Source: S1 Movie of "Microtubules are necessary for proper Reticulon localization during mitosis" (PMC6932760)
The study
The authors film ER proteins during the rapid, synchronous nuclear divisions of the syncytial Drosophila embryo, where nuclei near the surface share one cytoplasm, and use injected inhibitors to test which cytoskeletal parts matter for where the ER protein Reticulon-like 1 (Rtnl1) is found.

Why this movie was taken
It is part of the basic description of Rtnl1; the caption mentions no drug or injection. A living transgenic embryo is filmed from cycle 10 to cycle 13. Green is Rtnl1-GFP, an ER-shaping protein tagged at its own gene and used as a marker of tubular ER. Red is H2-RFP (His2Av-RFP), a histone marking DNA, used to follow mitotic stage. Single merged view. The printed clock runs from 00:00:01 to 00:48:11 (apparently h:min:s) over 290 frames, about 10 s apart; the caption instead says 30 s, so the interval is uncertain. Scale bar 10 µm.

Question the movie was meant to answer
Where is Rtnl1-GFP during the division cycles, and does its distribution change with the stage of the nuclei?

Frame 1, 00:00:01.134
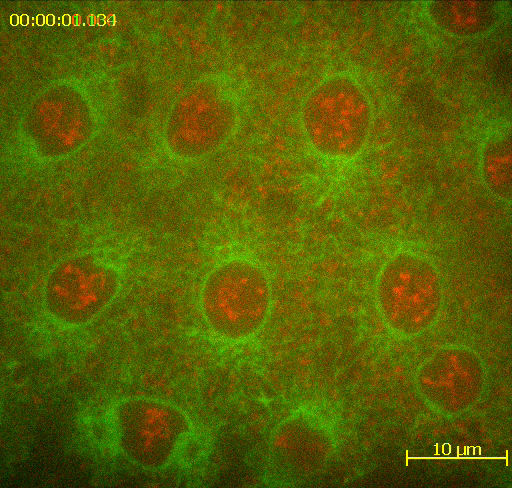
The early Drosophila embryo is a syncytium: its nuclei share one cytoplasm and divide nearly in synchrony, every ten to twenty minutes, without cytokinesis. Each nucleus organises its own territory of ER, continuous with its nuclear envelope, around a pair of centrosomes whose microtubules build the spindle. From other work, mitosis here is semi-closed: the envelope opens mainly at the poles, while ER membranes stay wrapped around the spindle. Rtnl1 is a hairpin protein that curves membrane into tubules, so Rtnl1-GFP tests whether this tubular ER is redistributed as Cdk1 activity rises and falls.

The nuclei now appear to be in late prophase or just entering prometaphase, probably of cycle 10, since they are widely spaced. His2Av-RFP shows chromatin condensed into clumps and short threads inside nuclei that still exclude the ER, with no excess of diffuse histone around the threads. Rtnl1 outlines each nucleus and spreads as a faint cytoplasmic network, but is already enriched beside the envelope, often on two opposite sides. One patch fans out like an aster, and a nucleus at the edge of the group is indented on both flanks by Rtnl1-rich membrane. These are probably the separated centrosomes, although microtubules are unlabelled. In other work, Rtnl1 begins to collect there just as tubulin enters the nucleus (PMC4331435), so the envelope may already be opening. Histone puncta in the cytoplasm may be maternal stores on lipid droplets.

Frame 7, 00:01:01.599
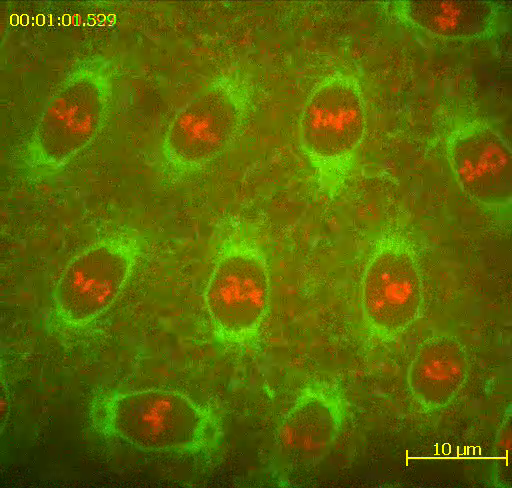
The nuclei have passed through prometaphase and are now close to metaphase. In the clearest nuclei the chromosomes gather within about 20-30 s into a band across the axis joining the two Rtnl1-rich caps, as expected if spindle microtubules have captured them. This supports reading the caps as spindle poles. So does the nucleus whose flanks were indented: it is now stretched to a lemon shape, with Rtnl1 encircling a small dark spot at each end, probably a centrosome.

Rtnl1 builds up more gradually, at the poles first and most strongly, while the rim along the spindle's sides also brightens and stays closed to ER. The surrounding network does not clearly lose Rtnl1 over this minute; it mainly loses fine detail, which compression smooths in this frame. A minute is short for new synthesis, so existing tubular ER is probably still the source, held on astral microtubules. Dynein need not do the gathering: in dividing spermatocytes the ER reaches the spindle poles without it (PMC6713755), and Rtnl1 caps still form in the companion embryo given the dynein inhibitor ciliobrevin D. The small rounder nucleus with weak caps is probably cut obliquely to its spindle.

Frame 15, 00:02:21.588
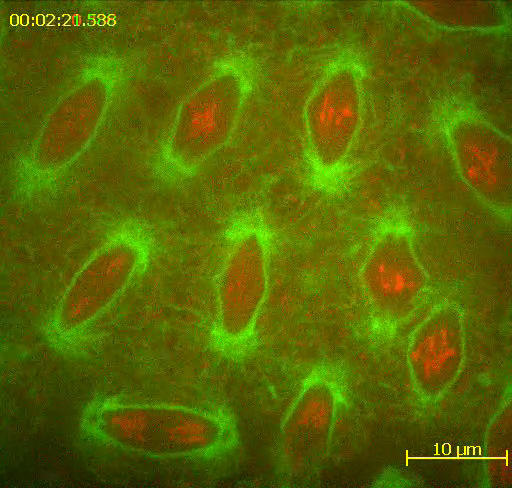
The nuclei have held metaphase for most of this interval and are now entering anaphase, a few tens of seconds out of step. His2Av-RFP stays in an equatorial band until about 01:50. The spindle whose centrosomes were ringed by Rtnl1 then splits its chromatin into two masses within 20-30 s, and its upper neighbour follows. Several nuclei farther right still hold chromatin centrally, so a mitotic wave is possible. This abrupt split fits APC/C activation freeing separase to cut cohesin. Two nuclei show only diffuse histone signal, perhaps because their chromatids lie out of focus.

The ER envelope lengthens and narrows without an obvious break along its flanks, as if the elongating spindle were stretching it. Rtnl1 remains concentrated in the polar caps, which now fray into aster-like fibres, so it has not dispersed at anaphase onset. The small nucleus lengthens too, supporting an oblique or tilting spindle, but its caps stay weak.

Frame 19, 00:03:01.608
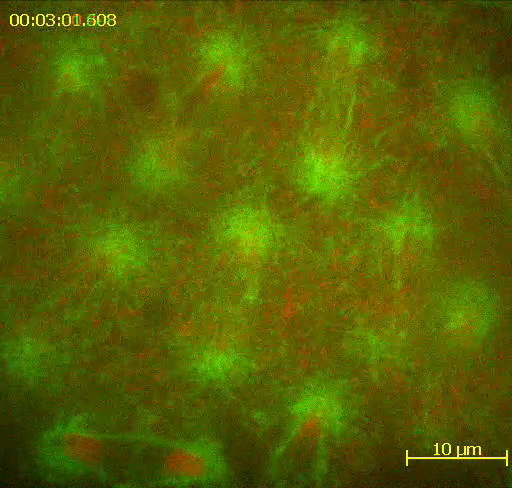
The spindles are moving from early into late anaphase, pushing their sister chromosome sets apart. The spindle nearest the field edge shows this best. Its histone masses go from about 6 to 10 µm apart in 40 s and compact, while the spindle as a whole lengthens, so anaphase B is contributing, probably through sliding interzonal microtubules. Rtnl1 still lines its flanks and caps both poles; the midzone between the chromatin masses remains clear of ER, with no pinched-off daughter envelopes yet.

The other nuclei lose their rims and chromatin, leaving paired, rounded Rtnl1 patches at the former poles. Because chromatin vanishes too, the spindles have probably left the focal plane; envelope breakdown or Rtnl1 dispersal cannot be inferred. Polar enrichment nonetheless persists.

The late nuclei on the right split from about 02:31, supporting a slight mitotic wave. The small nucleus also divides, its chromatin streaming toward one pole, where a broad Rtnl1 patch now appears.

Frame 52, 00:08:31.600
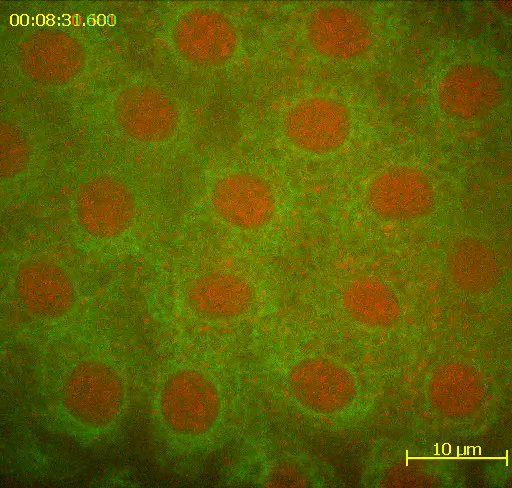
The embryo has left mitosis and entered the next interphase, probably of cycle 11, and Rtnl1 has lost its polar enrichment. The Rtnl1 patches loosen by about 04:00 and are mostly gone by 04:50, leaving a fine network through the shared cytoplasm and only a faint perinuclear rim. Focus contributes, but the nuclei at the edge of the group stay visible while their Rtnl1 surround also weakens, so dispersal is probably real. As Cdk1 activity falls, shrinking asters and a weaker mitotic hold of ER on their microtubules would let the tubules spread back out.

His2Av-RFP now fills smooth ovals without visible chromosomes, so the chromatin has decondensed, and the ovals exclude ER, consistent with resealed envelopes. A nucleus in plane since 04:00 grows from roughly 4-5 to 6 µm long, as expected from nuclear import and added envelope membrane. The central nuclei reappear from about 04:50, at least one inside the last fading Rtnl1 patch, as expected of a daughter nucleus re-forming beside its former pole. They are small and faint at first, so much of their apparent growth is probably their return toward the focal plane.

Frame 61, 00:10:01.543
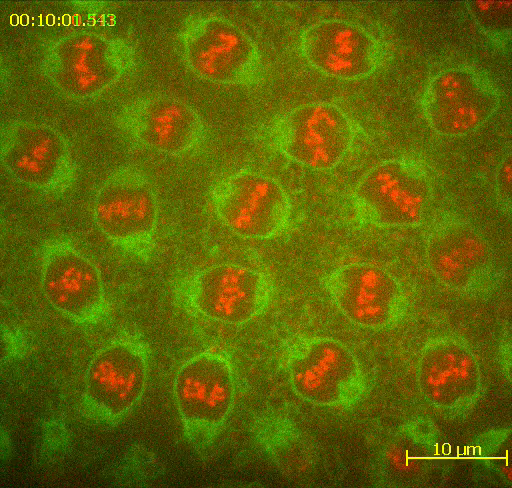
The nuclei have entered the next mitosis, probably of cycle 11, and Rtnl1 has returned to the spindle poles. The Rtnl1 cycle therefore repeats, and these nuclei stay in plane, so refocusing cannot easily explain it. From about 09:00 chromatin becomes granular, then resolves into chromosomes that form irregular bands between the Rtnl1 caps by 10:01, which is late prometaphase to early metaphase.

Rtnl1 caps appear before alignment is complete. One nucleus at the edge of the group is already dented beside a growing Rtnl1 patch at 09:01, probably where a centrosome's microtubules press on the envelope. Diffuse nuclear His2Av-RFP then falls by about 09:30 at the edge and 09:50 in the centre, while some nuclei are still dented. The envelope has probably already become permeable, although condensation may add to the fall. Caps and rim strengthen over the next minute as the cytoplasmic network thins, favouring recruitment of existing tubules.

Nuclei along this edge align some 20-30 s before central ones, and their caps lead too. Rtnl1 thus follows each nucleus's own stage, as a travelling wave of Cdk1 activation would predict. The largely continuous rim still keeps bulk ER out of the spindle region.

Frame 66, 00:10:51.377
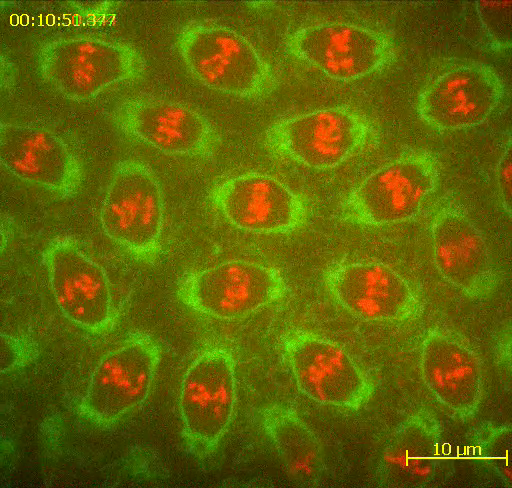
The spindles are settling into metaphase, and the tubular ER around them is being remodelled into tight, spindle-shaped shells. No sister chromatids have separated. In several central nuclei the chromosome band shortens and thickens, from about 6 to 4.5 µm in one of them, as expected when kinetochore microtubules gather chromosomes toward the spindle axis. A few nuclei near the edge still carry stray chromosomes, so alignment is not complete everywhere.

The Rtnl1 caps that dented several nuclei at 10:01 no longer do so. The dents flatten over about 20-40 s, and rounded outlines become lemon-shaped with caps at their tips. Chromosomes in a dented nucleus were already drawn into a band, so microtubules had probably entered before the dent disappeared. The new shape therefore more likely shows the growing spindle pushing its poles outward than the first opening of the envelope. In other work tubulin enters just before Rtnl1 builds up at the poles (PMC4331435); neither openings nor microtubules are labelled here.

Rtnl1 also brightens along the flanks while the cytoplasmic network fades further, consistent with continued recruitment of tubules, though compression smooths fine network detail. The spindle interior remains largely free of Rtnl1.

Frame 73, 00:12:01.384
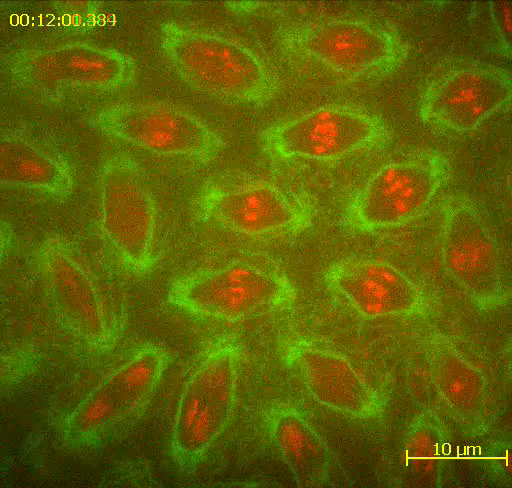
The first spindles of this division have entered anaphase, both near the edge of the group and on its far side, while central ones trail. In the clearest edge spindle, the chromatin is still an irregular band at 11:21, broadens by 11:41, stretches along the spindle axis by 11:51 and forms two masses about 6 µm apart at 12:01. A far-side spindle also draws its chromatin into an axial streak by 11:51. Several central spindles still hold equatorial chromatin at 12:01, so APC/C activation probably reaches nuclei at different times, but not as one wave moving inward from the edge. The edge spindle kept a ragged band until just before splitting, so the edge nuclei's apparent strays may partly reflect tilted sections.

The dividing spindle also lengthens and narrows, its ER shell deforming with it without a visible gap along the flanks. Rtnl1 stays at the poles and rim through anaphase onset, but the caps fray, and parallel strands appear beside some flanks, possibly layered membranes or tubules along astral microtubules. Chromatin vanishes from some spindles whose shells remain, probably because it has moved out of focus.

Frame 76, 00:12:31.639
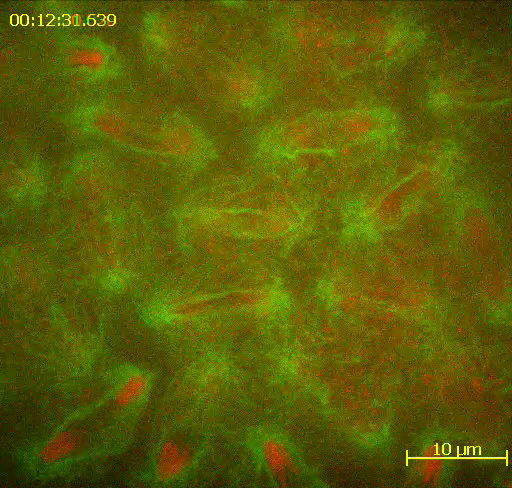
The division has swept into anaphase across the group, and the leading spindle is now in late anaphase. Its sister chromatin masses move from about 6 to 9 µm apart in 30 s and compact against the Rtnl1 caps, while the pole-to-pole distance also grows. Poleward pulling on chromosomes and spindle elongation are therefore probably both contributing. Its ER shell still spans the midzone, with one flank clear and the other bowed and faint; no daughter envelope has pinched off.

The central spindles lose their equatorial bands by 12:11-12:21. In several, chromatin spreads along the axis as the shell narrows, so they trail the leader by only some 10-20 s. Shells and chromatin then fade together, leaving thin Rtnl1 lines and diffuse polar patches, which suggests grazing sections rather than shell collapse. The previous anaphase also ended with central spindles leaving focus while edge ones stayed, so the cortex or spindles may shift in depth at mitotic exit. Rtnl1's polar bias survives where visible.

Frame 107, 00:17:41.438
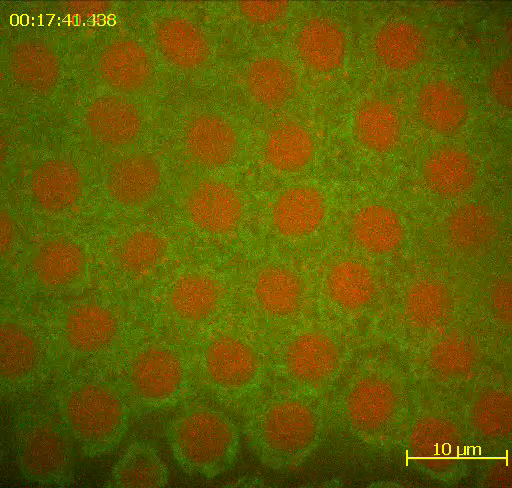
The embryo has completed this mitosis and entered another interphase, probably of cycle 12, with Rtnl1 again spread from the spindle poles into a fine network. Edge nuclei that stay visible have rounded up with diffuse His2Av-RFP by about 14:10. They then grow from roughly 4 to 5 µm, as expected of chromatin decondensing and resealed nuclei importing protein. Their polar Rtnl1 is already gone, so dispersal probably accompanies falling Cdk1 activity, as after the previous division. By 17:41 the nuclei are smaller and far more crowded than in the last interphase, and no Rtnl1 caps have re-formed.

The central nuclei are out of sight by about 12:50, before their anaphase can be followed to its end, and stay so until about 15:00. They then return from the edges inward, most of them by 16:30. Meanwhile histone puncta and dark, probably yolk-filled gaps occupy the plane, suggesting that it cut below these nuclei. The Rtnl1 halos around edge nuclei, separated by dark gaps, are probably cytoplasmic buds cut near the curved surface, rather than mitotic recruitment.

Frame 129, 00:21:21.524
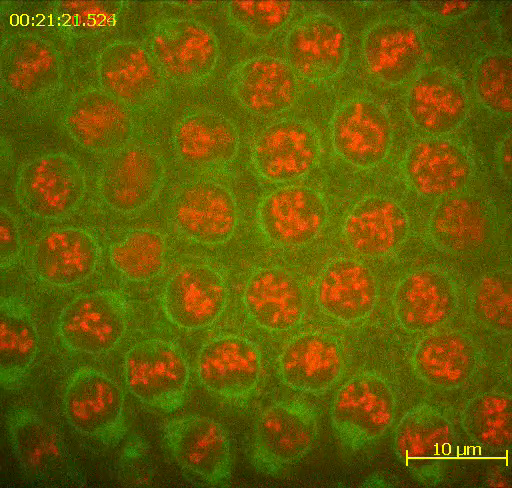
The embryo has entered its third filmed mitosis, probably that of cycle 12, about 11 minutes after the last entry, and Rtnl1 is gathering around the nuclei again. Until about 19:30 the nuclei mainly enlarge with diffuse chromatin. His2Av-RFP turns granular by 20:11, and by 21:21 most nuclei hold distinct chromosomes that have drawn away from a rim now about 6 µm wide, up from 5, consistent with continued import and swelling before the envelope opens.

The edge nuclei lead: Rtnl1 caps dent them by 20:11-20:41, and some now align chromosomes between caps. Central nuclei instead gain a thin, even Rtnl1 rim, mostly between 20:41 and 21:21. The network between them dims, but the rim stands out more by contrast than by added brightness, so recruitment of existing tubules is less clear here than in the last mitosis. Their missing caps probably reflect their earlier stage, although centrosomes lying above or below the plane could also hide them. A few nuclei with diffuse histone may be lagging or cut off-centre.

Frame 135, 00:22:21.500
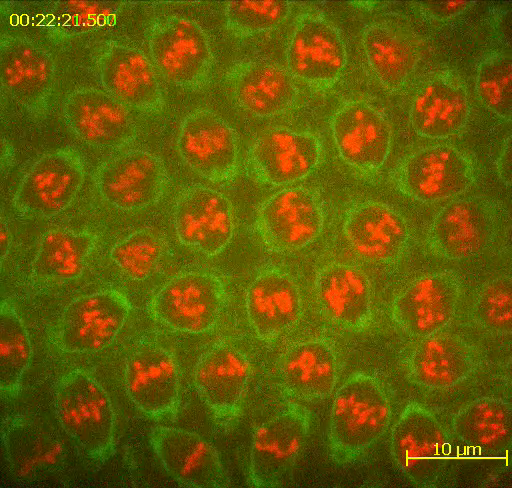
The central nuclei have moved from late prophase into prometaphase, and their Rtnl1 caps have now appeared. This supports an earlier stage, rather than hidden centrosomes, as the main reason for their absence. In one central nucleus, His2Av-RFP chromosomes spread across about 6 µm draw into a compact 4 µm block, mostly between 21:41 and 22:11, as expected once microtubules capture them. No sister chromatids have separated.

Caps sharpen in the central nuclei from about 21:51, and round outlines become lemon-shaped. At the edge, the dents flatten into pointed tips, as in the previous mitosis, probably because spindles now push outward through opened poles. The ER still forms a largely continuous shell that keeps Rtnl1 out of the spindle.

Central nuclei align roughly 40-60 s after edge nuclei, a longer lag than last cycle, which would fit the slower Cdk1 waves reported for later cycles. The small nucleus with diffuse histone resolves chromosomes only by 22:11-22:21, so it was probably lagging, though a depth shift could contribute.

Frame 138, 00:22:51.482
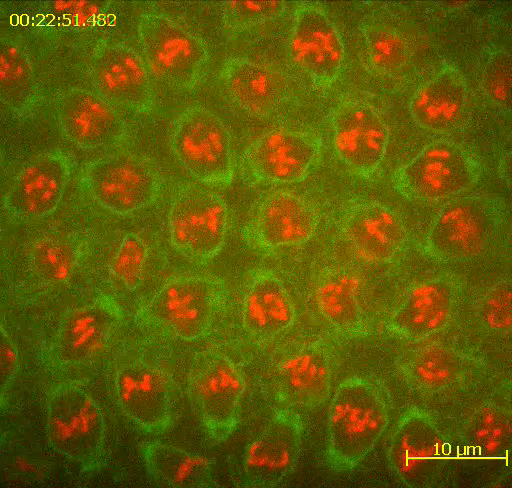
The nuclei are still in prometaphase to early metaphase, gathering chromosomes toward the spindle equator, and none has separated its sister chromatids. Near the edge, His2Av-RFP clusters tighten, in one nucleus from about 4.5 to 3 µm across. Others stay ragged or sit nearer one pole, so edge alignment is less complete than the earlier lead implied. Off-centre clusters may still be congressing, or belong to spindles tilted so that one pole leaves the plane; their thick cap at one end and faint cap at the other favour tilt.

Several central ER shells grow more angular, with Rtnl1 thickening at pole-like corners, probably as their spindles push outward. The shells remain largely closed along their flanks and Rtnl1 stays outside the spindle, so polar enrichment is being maintained rather than strikingly increased. The small lagging nucleus narrows from about 5 to 3.5 µm while its histone signal stays partly diffuse. It may be forming a spindle, but chromatin and rims also fade in neighbouring nuclei, so a depth shift could contribute.

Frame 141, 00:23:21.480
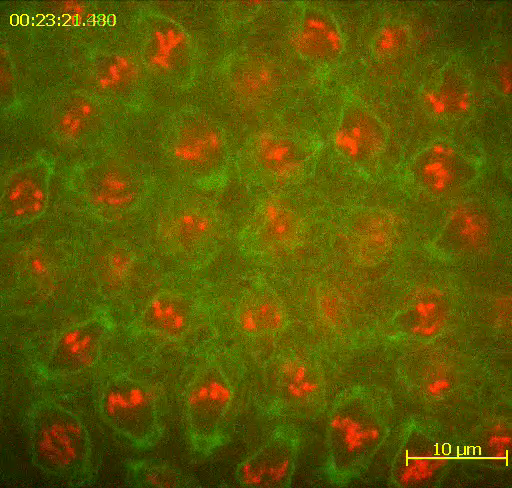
The edge spindles are in metaphase or very close to it, while the central ones are leaving the focal plane, and no nucleus shows two clearly separated sister chromatin sets. Beside the edge, one spindle draws its His2Av-RFP cluster into a flatter band across the axis, as expected when kinetochore microtubules balance. The band still lies far from the thick Rtnl1 cap, which supports a tilted spindle. In the outermost nucleus on that side, the band spreads into a dimmer, streaked patch. This could be early anaphase or a plate turning toward the viewer.

Central nuclei lose chromatin and Rtnl1 rim together, and the small laggard shrinks to a faint spot, so a depth shift is likelier than ER dispersal. The fine Rtnl1 strands that replace them are probably ER beside the spindles. Since the fading starts before clear anaphase, the depth shift I linked to mitotic exit may begin earlier. Where edge shells remain visible, Rtnl1 still marks poles and flanks.

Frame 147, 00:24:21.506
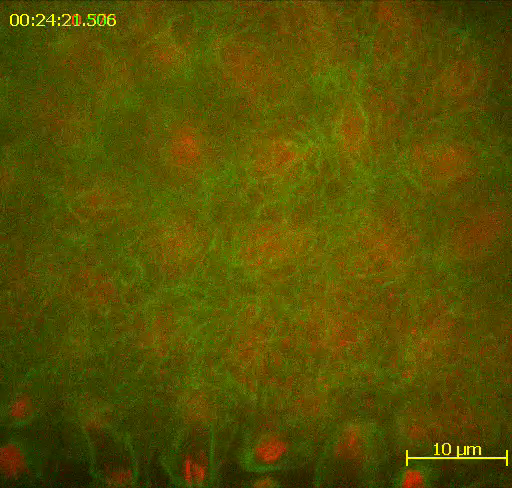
The edge spindles have entered anaphase and are pulling their sister chromatids apart, again ahead of any visible split farther in. The outermost nucleus already shows long axial streaks at 23:31, so its patch in the last note was probably early anaphase rather than a turning plate. Its inner neighbours follow over about 10-20 s. One holds its His2Av-RFP band until 23:41, draws it into streaks along the spindle by 23:51 and has two masses roughly 6 µm apart by 24:21, the inner one faint. The streaks are probably chromosome arms trailing their kinetochores.

The ER shells narrow with these spindles, leaving nearly parallel Rtnl1 flanks. One compact chromatin mass sits against an Rtnl1 cup, probably a daughter set reaching its polar cap, so polar enrichment persists into anaphase here.

Central chromatin shrinks to spots and blurs without a visible split, leaving Rtnl1 strands. These spindles have probably left the plane, so their anaphase timing and Rtnl1 dispersal cannot be judged.

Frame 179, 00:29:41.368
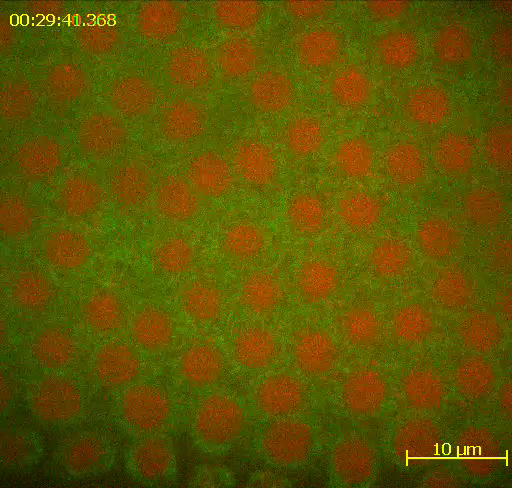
The embryo has finished its third filmed mitosis and is in interphase, probably of cycle 13, with Rtnl1 once more dispersed from the spindle poles into a fine network. At the edge, chromatin is still in compact masses about 3 µm across at 25:11. It becomes rounder and dimmer by 26:11, then fills smooth discs of roughly 4-4.5 µm by 27:01-29:41. This is expected as chromatin decondenses and resealed nuclei import protein.

Rtnl1 caps are absent from edge nuclei by about 27:01, so dispersal again accompanies mitotic exit. Central nuclei return from the edges inward, mostly between 27:01 and 28:51, so when their caps dispersed remains hidden. The nuclei are now more numerous and more crowded than in the last interphase.

One histone-bright nucleus enters the plane at about 26:45, before its central neighbours, with an Rtnl1-rich patch nearby. It widens to about 3.4 µm by 27:41, then shrinks to a spot under 2 µm by 28:31 and is gone at 28:41, without dimming first, while its neighbours enlarge. It therefore probably lies deeper than they do and passes out of the other side of the plane. In other work damaged nuclei sink from the cortex after a faulty mitosis; this may be one, although its fault is not visible.

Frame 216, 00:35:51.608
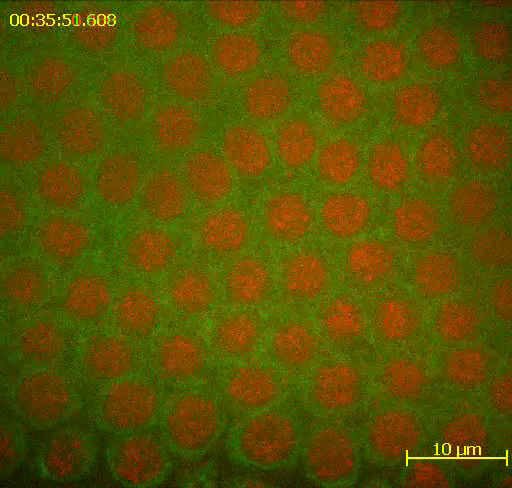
The nuclei have spent these six minutes in a long interphase, and their chromatin is now beginning to reorganise, probably in early prophase of cycle 13. Many central nuclei grow from about 3.5 to 4.2 µm, mostly by 32:41, as expected from continued nuclear import. His2Av-RFP then changes from nearly even to speckled, first clearly between about 32:41 and 33:51. By 35:51 some nuclei hold coarse clumps, most distinctly at the edge of the group, but no aligned chromosomes.

Rtnl1 remains a fine network without clear polar caps, so this early chromatin change precedes obvious polar recruitment here. Brighter Rtnl1 arcs around edge nuclei could mark early gathering, but they resemble the earlier cytoplasmic halos and vary with the plane of section.

The last mitotic entry began near 20:11, so this cycle already exceeds the previous roughly 11 minutes. In other work, Chk1-dependent restraint of Cdk1 lengthens these late cycles as the nuclear-to-cytoplasmic ratio rises.

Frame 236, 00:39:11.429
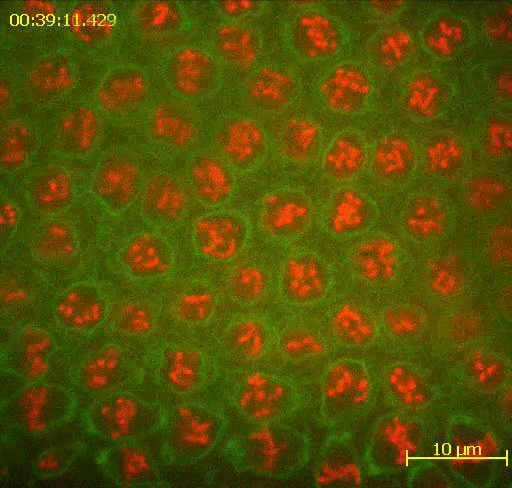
The embryo has entered its fourth filmed mitosis, probably that of cycle 13. Edge nuclei are in prometaphase to metaphase, while many central ones remain in late prophase or early prometaphase. Speckled His2Av-RFP resolves into separate chromosomes at the edge by about 37:01-37:31, but mostly between 38:01 and 38:41 in the centre and latest in part of its far side, so the wave takes a minute or more. About 17 minutes have passed since the last granular stage, confirming the longer cycle.

Rtnl1 gathers after chromatin starts condensing, again following each nucleus's own stage. Patches thicken beside edge nuclei by 37:31-38:01, and one spindle there holds a chromosome band between two Rtnl1-rich ends. Central nuclei gain thin, closed rims after 38:01, but mainly because the network around them dims: the rims barely brighten and clear caps are scarce. Recruitment is therefore much weaker than in earlier mitoses, or hidden by the depth of section and fading signal. Some rims become angular around chromosomes that have drawn inward, perhaps as microtubules begin capturing them. No sister chromatids have visibly separated.

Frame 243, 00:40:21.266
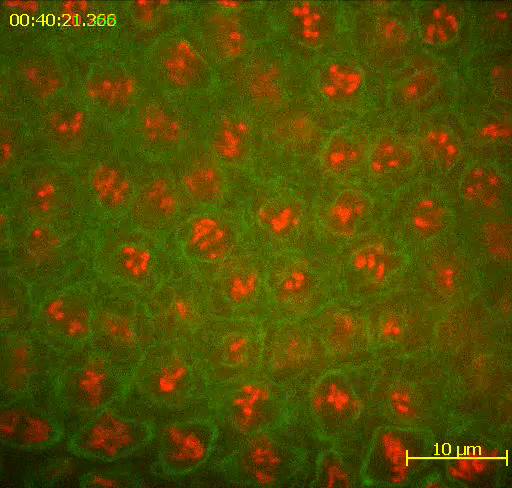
The spindles at the edge of the group have begun anaphase, while nuclei farther in are still gathering chromosomes. In the outermost clear spindle, a His2Av-RFP band across the axis at 39:41 becomes a broad patch by 40:01 and shows two lobes about 3 µm apart by 40:21. Its neighbour keeps a narrow, irregular band until 40:01, then spreads to about 4 µm along its axis, and the next spindle has not split. This sequence fits another wave of APC/C activation. Rtnl1 still lines the flanks and pointed ends of these ER shells, so the enclosure persists through early separation.

One nucleus just inside the edge moves its chromosomes from an arc along one side at 39:41 to a central cluster by 40:01, probably as microtubules capture and balance them. Many central chromosome sets also shrink, but their Rtnl1 rims fade too, leaving fine strands. Congression and a depth shift are probably mixed there, so weak central caps do not show that polar recruitment failed.

